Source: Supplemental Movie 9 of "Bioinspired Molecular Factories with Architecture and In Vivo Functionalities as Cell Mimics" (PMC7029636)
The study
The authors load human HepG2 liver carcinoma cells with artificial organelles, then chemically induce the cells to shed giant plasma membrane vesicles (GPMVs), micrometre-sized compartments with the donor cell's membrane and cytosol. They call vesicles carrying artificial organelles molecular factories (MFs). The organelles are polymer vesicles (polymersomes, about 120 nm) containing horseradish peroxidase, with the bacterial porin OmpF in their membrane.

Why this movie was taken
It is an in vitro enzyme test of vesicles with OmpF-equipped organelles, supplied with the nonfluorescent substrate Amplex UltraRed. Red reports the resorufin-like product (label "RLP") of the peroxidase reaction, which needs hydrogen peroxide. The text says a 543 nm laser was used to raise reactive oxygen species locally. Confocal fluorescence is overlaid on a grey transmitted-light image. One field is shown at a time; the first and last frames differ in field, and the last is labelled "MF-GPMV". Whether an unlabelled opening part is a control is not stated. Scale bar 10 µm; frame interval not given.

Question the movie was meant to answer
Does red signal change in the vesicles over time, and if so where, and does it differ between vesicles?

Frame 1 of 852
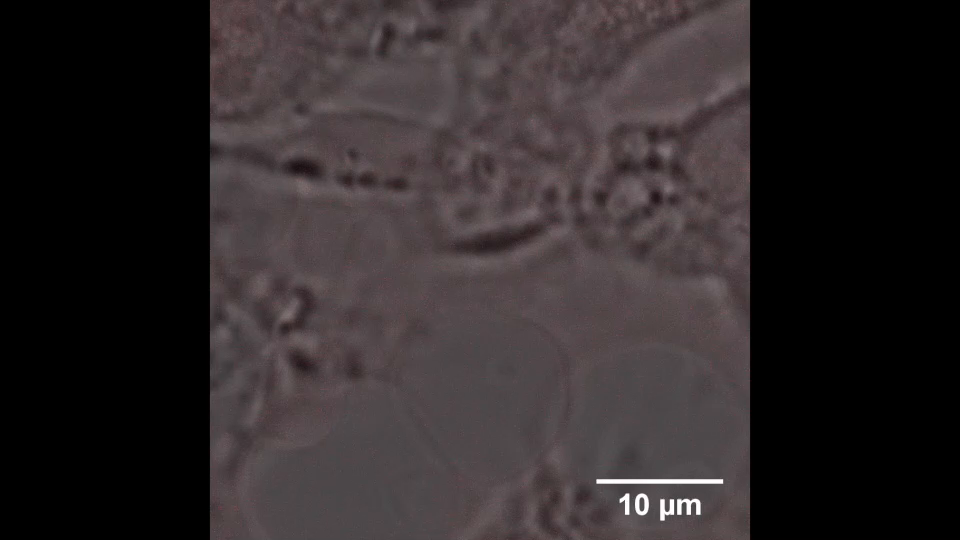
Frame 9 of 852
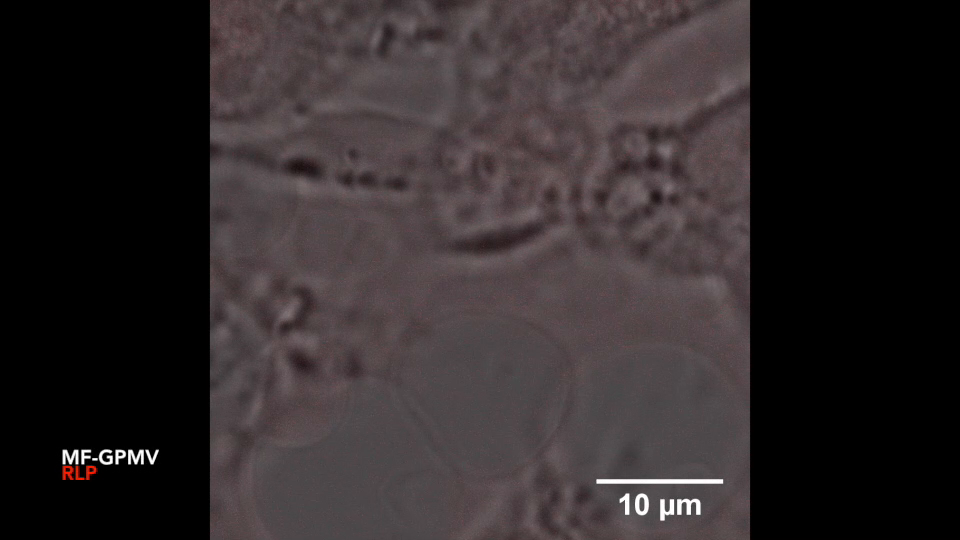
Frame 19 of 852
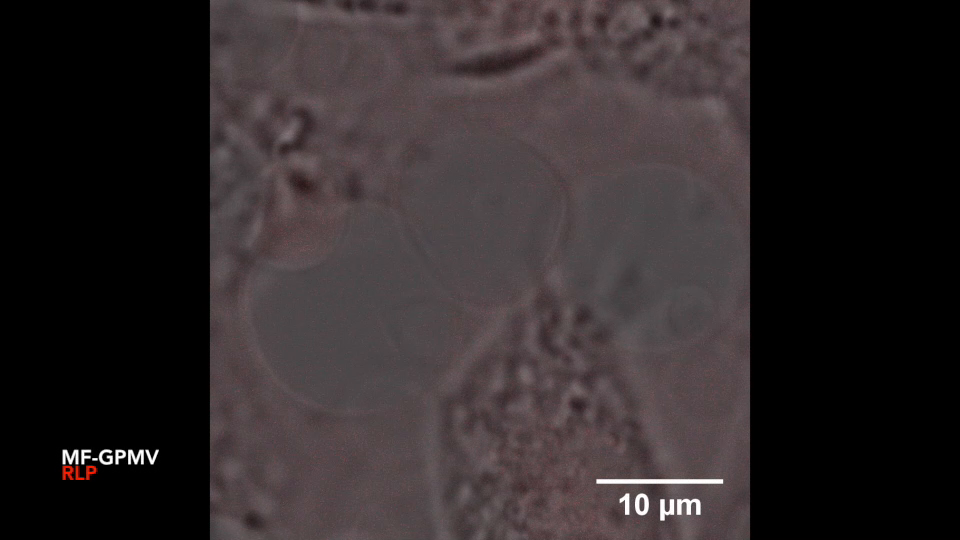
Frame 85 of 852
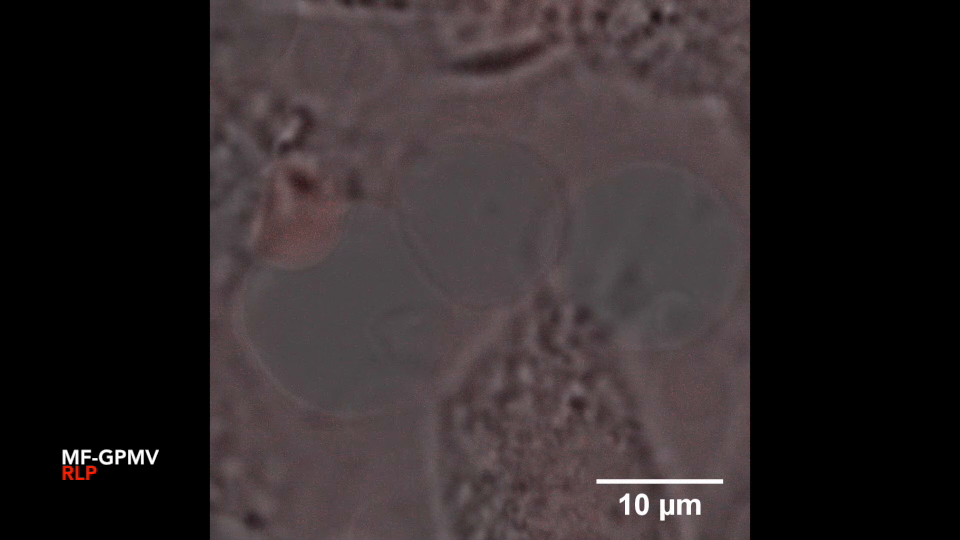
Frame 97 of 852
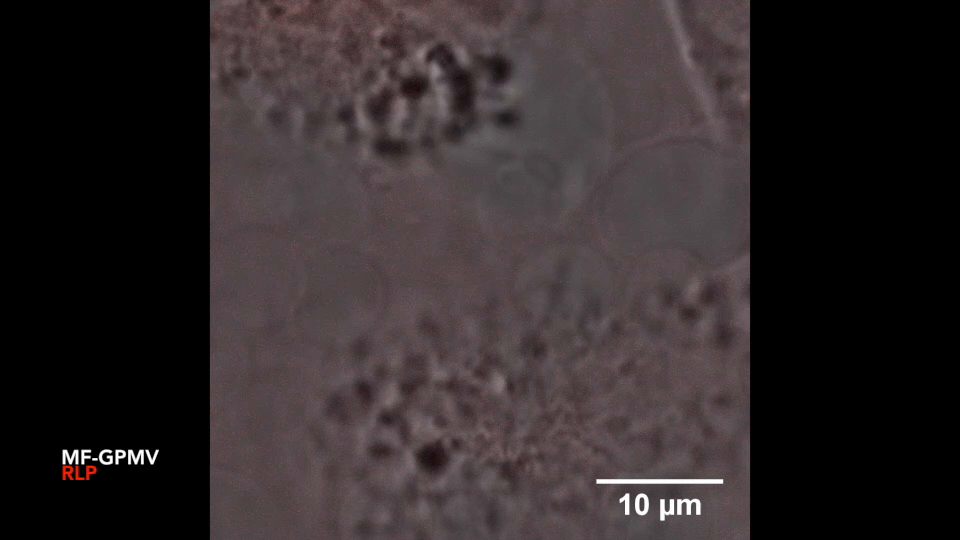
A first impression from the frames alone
Starting lumen level appears to predict which vesicles fill. Seen: the small early vesicle and the last producer match or slightly exceed the medium before rising, while vesicles that start clearly below the medium stay silent for as long as they are followed. Inference: membrane leakiness to substrate or peroxide may decide who reacts, rather than organelle number. The vesicle population could be split into sealed and permeable classes. Two alternatives matter. Early product may already have raised the starting level. Small vesicles may also look medium-like because the optical section includes medium above and below them. Some medium-like vesicles stay silent, so permeability would be necessary but not sufficient.

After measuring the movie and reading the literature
Vesicles that fill start as red as medium
In two movies of cell-derived vesicles, all 11 filling vesicles with an early enough reading began about as red as the surrounding liquid, while 32 that began clearly darker did not fill brightly (one dark vesicle slowly caught up with the liquid); whether this reflects leaky membranes or product made earlier is untested.

No inert tracer, organelle label or pre-reagent baseline exists here, so the cause is untested. The pattern itself is present. I measured red excess inside vesicles and in nearby medium in the given movie and its partner, file s011. All 11 rising vesicles with an early enough reading began at 0.90-1.23 times medium: the small early one 0.90, the last producer 1.02. Thirty-five silent vesicles began at 0.32-0.92. In the main movie, 22 began below 0.8 and none ended above 0.72. Four medium-like vesicles stayed silent or nearly so: a medium-like start is not sufficient.

It is also not shown to be strictly necessary. In s011, ten began below 0.8. One, T6, lying between bright neighbours, rose from 0.47 to 0.84 and then about 0.99 of medium; an automatic medium estimate puts it at 1.18. Glare or uptake of neighbours' product may explain this. Its neighbour T7 also brightened. Only three of the 11 risers were seen sitting at medium level before their own rise, and some silent windows were short.

Size does not explain the pattern: starting level does not correlate with radius among silent vesicles, and large risers also start medium-like. Focal height was not controlled.

The dark lumens are informative. After two hours with reagents they still exclude the red medium, although the paper says product crosses the membrane rapidly; organelle-free vesicles in Fig S19 look the same. Vesicles may differ in exchange with the medium. Equally, active ones may simply have made product before filming. Q6, Q1 and P1 followed the medium first, which argues against a beam-driven start from darkness but not against earlier reaction.

The check exposed a larger problem. The Fig 5D picture, captioned without OmpF, is the main movie's field around frames 555-620; the Fig 5C picture, captioned with OmpF, is the s011 field around frames 629-673 (matched by eye). The S9 and S10 captions are most likely exchanged relative to the files, so this movie is probably the control. The rises seen here would then occur without OmpF, where the paper reports only minor or no increase. Residual peroxidase access, photo-oxidation or carboxylesterase (PMC4708625) are candidates the movies cannot separate.

GPMV permeability is already a published topic by title (seen in a check, not opened). The link between starting level and later filling was not found in the passages read or in my searches.

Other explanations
1. Earlier product. Active vesicles made product during the 2 h incubation, so a medium-like start reports activity, not permeability. About 35%. For: incubation in Methods; Q7 gained 6.5 units and Q5 about 5 in one acquisition. Against: P1, Q1 and Q6 followed medium before rising. This argues against a beam-driven start from darkness but not against pre-reaction.

2. Conversion independent of OmpF organelles (residual peroxidase access, carboxylesterase, photo-oxidation), with vesicle content setting both start and slope. About 20%. For: the main movie appears to be the OmpF-free control and still has risers; PMC4708625 reports carboxylesterase converting Amplex Red without peroxidase or peroxide. Against: Fig S19 shows no filled organelle-free vesicle, though it is one image; the movies use Amplex UltraRed.

3. Optical section or size. About 5%. For: small vesicles include medium above and below. Against: no radius correlation; large vesicles of both kinds. Focal height uncontrolled.

4. Display artefact or bleaching. Under 1% for the overall contrast: neighbours in one frame behave oppositely, and no red pixels reached the saturation threshold in the main-movie frames sampled. Glare does affect T6 late values.

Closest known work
Nearest opened: PMC7029636 (the source), same data; it explains heterogeneity by organelle transfer and assumes a permeable vesicle membrane. Left as new: the link, in 11 of 11 measured risers, between a medium-like start and later filling, and the persistent exclusion of red medium by most silent vesicles.

PMC4708625 (opened): carboxylesterase turns Amplex Red into resorufin without HRP or H2O2 in liver, other tissues and cultured cells; also mentions photosensitivity. A confound, not the same result.

PMC10046094 (opened, passages only): TP10 pores in liver-cancer-cell GPMVs. Its reference list names Skinkle, Levental and Levental 2020, 'Cell-Derived Plasma Membrane Vesicles Are Permeable to Hydrophilic Macromolecules' (Biophys J): the closest result by title, not found or opened, so whether it separates sealed from leaky vesicles is unchecked.

PMC11420866 (opened): vesiculation chemicals; the permeability search returned only dye labelling. PMC5751824: seen in search only.

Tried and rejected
Automatic medium estimate: picked dark lumens (5.9) in some main-movie frames, so replaced by hand-picked patches. In s011 it looked plausible and gives T6 1.18, reported above as evidence against. Size as sole explanation: no correlation. Main movie as OmpF-positive sample: contradicted by Fig 5. P3 and P5 dropped because already risen; the P3 fall in a check is probably ROI mismatch during stage movement, as are the S24 slopes. Start against slope among producers not fitted: narrow range, and producers were chosen because they rise. File frames repeat acquisitions and vesicles were not formally re-identified across pans, so counts may not be fully independent.

